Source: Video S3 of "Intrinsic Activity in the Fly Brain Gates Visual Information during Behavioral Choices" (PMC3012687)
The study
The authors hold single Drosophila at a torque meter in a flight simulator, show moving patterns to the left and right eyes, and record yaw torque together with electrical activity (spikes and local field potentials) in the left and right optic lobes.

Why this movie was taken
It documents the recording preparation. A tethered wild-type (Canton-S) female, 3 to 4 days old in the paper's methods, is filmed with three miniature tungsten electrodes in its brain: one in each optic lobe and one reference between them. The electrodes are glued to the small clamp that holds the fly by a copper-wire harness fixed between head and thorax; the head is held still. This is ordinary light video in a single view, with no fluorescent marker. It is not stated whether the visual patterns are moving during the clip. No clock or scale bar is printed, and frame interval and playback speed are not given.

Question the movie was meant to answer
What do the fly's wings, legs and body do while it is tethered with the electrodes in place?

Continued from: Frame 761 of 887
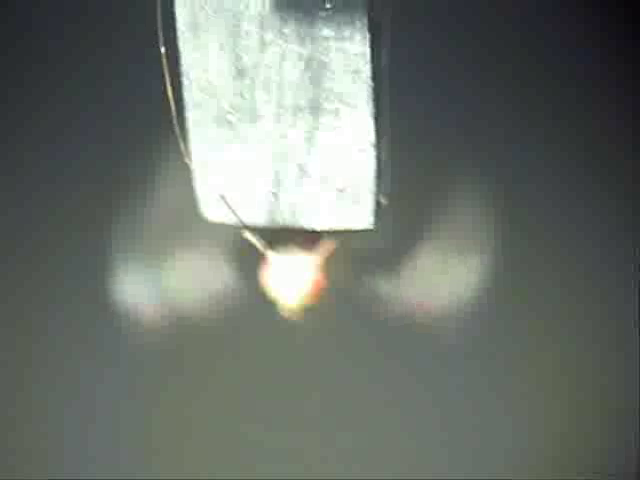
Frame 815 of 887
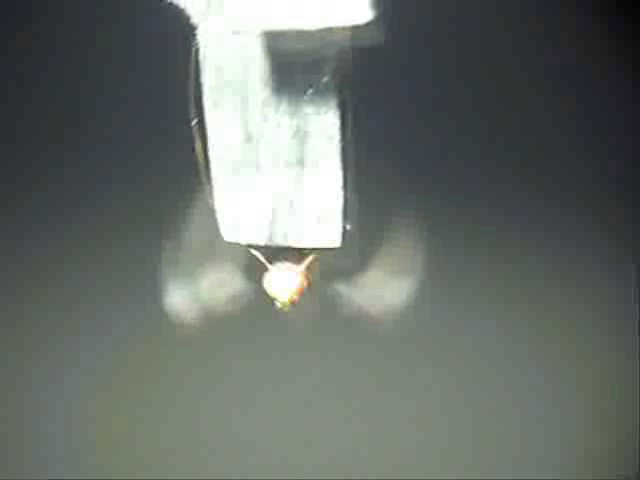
The fly keeps flying with no clear steering: both wings stay blurred at every sampled moment, and the fans shrink by about 30%, the same as head and clamp. The pointed fan still reaches about a tenth farther from the head than the rounded one, so no lasting yaw manoeuvre is visible. Around frame 805 the rounded fan's lower margin sits lower relative to the clamp, while the other changes less; the wings come into focus at about the same time, so a small change of one stroke is possible but not secure.

Sharper focus on the wings now shows each fan curving up beside the clamp as a faint dorsal arm above a brighter ventral part. The curved outer edge probably follows the wingtip path. The wing would linger near ventral reversal, brightening that end, although the lighting could contribute.

The two harness wires keep their symmetrical angles into the head, with no sign of slip. The electrode line that continues along one of them over the clamp fades into glare, so its loss is not movement. No leg is seen below the head, so there is no sign of the leg extension flies use when landing.

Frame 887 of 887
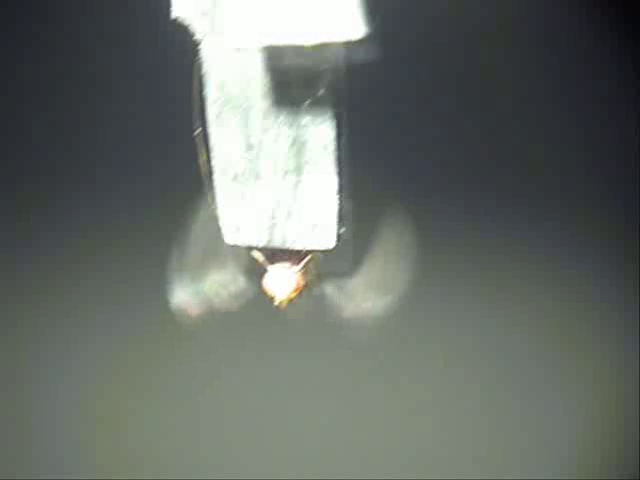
The fly is still flying at the end of the clip, and in the last frames both wings extend their strokes ventrally, one more than the other. The camera is almost still from about frame 829, and clamp and head do not move, yet from about frame 863 the pointed fan's lower margin near the head drops by about a third of a head width, its inner edge approaches the head, and it stays low to the end. The rounded fan's lower margin drops about half as far, more slowly, and has partly recovered by frame 887. The faint dorsal arms brighten slightly on both sides.

A shared ventral change with an added difference between sides fits a combination of more stroke amplitude overall and some steering. Undisturbed tethered flies make both symmetric and antisymmetric changes of ventral amplitude (PMC4339832), and descending neurons that set wingbeat amplitude can act on both sides together or separately (PMC9206711). A larger stroke by the pointed-side wing would tend to turn the fly away from that side. Part of the abrupt step at frame 865 coincides with a jump in image detail on the clamp, but the drop continues afterwards, so a real stroke change is likely; its cause and any torque are not shown.

The harness wires keep their angles, the head does not rotate, and the proboscis does not extend. The thin projection that hung below the mouthparts at the start is absent in this similar view, so that leg has probably been drawn up, or lies out of focus.

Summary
A flying *Drosophila* turns visual motion into torque through optic lobes, descending neurons and thoracic motor circuits: stretch-activated power muscles drive the wingbeat, while steering muscles trim each wing. Here the fly is already in flight at frame 1 and still in flight at frame 887, with its wings blurred into fans whenever they are in view. The outer wing paths leave the field by frame 189, and one wing is out of sight from about frame 277 to about frame 661. Both fans are complete again by frame 723. Their size mostly follows the camera's approach and retreat. The clearest stroke change comes from about frame 863: with the camera still, both wings extend ventrally, the pointed-fan wing about a third of a head width and the other about half as much, and the second partly recovers by the end. The head stays fixed throughout. The two pale rods at the head are very probably the copper harness wires, as in the study's insertion clip. The electrodes are much finer dark lines, seen beside the wires and at the midline in close views and running in front of the clamp at about frames 683–761. The mouthparts do not extend and the antennae show no resolved deflection. Visual stimulation, neural activity and torque cannot be seen.

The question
The movie answers this partly. It shows clearly that the fly can fly with the electrodes in place: both wings beat at frames 1–237 and 683–887, with no visible stop. The wings do not hold a perfectly constant stroke, since both shift ventrally near the end. One wing is unseen in much of the middle, so continuous beating of both is inferred. The head neither turns nor visibly slips against the harness wires, best seen at frames 237–579; electrode tips inside the brain cannot be seen. No leg kicking or landing-type leg extension is evident, unlike the insertion clip, where legs swing out below and beside the head. One thin projection, possibly a leg, fades from view by about frame 157 and is absent at the end. The head and clamp hide most of the thorax and abdomen, so body movement is largely unanswered.

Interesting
1. From about frame 863 both wings extend ventrally, one farther and for longer. This could be more flight power combined with a turn away from the farther-reaching wing. Confidence that the stroke changed is moderate to high, because head and clamp do not move; confidence in a turn is low. High-speed video synchronised with torque, optic-lobe activity and steering-muscle recordings would test whether a visual choice preceded it.

2. One fan stays rounded near the head and the other pointed, usually reaching about a tenth farther. This could be a fixed turning bias, perhaps from mounting or electrode damage, but an oblique view is likelier. Confidence in a biological cause is low. Film symmetrically from above and behind while recording torque, before and after insertion.

3. The thin projection below the head fades in place by frame 157 as focus moves to the face, which suggests a leg behind the head going out of focus. Its absence in the similar wide view at the end suggests the leg was drawn up at some unseen moment. Confidence is low to moderate. A fixed-zoom side camera would show leg posture, and whether it changes with optic-lobe activity.

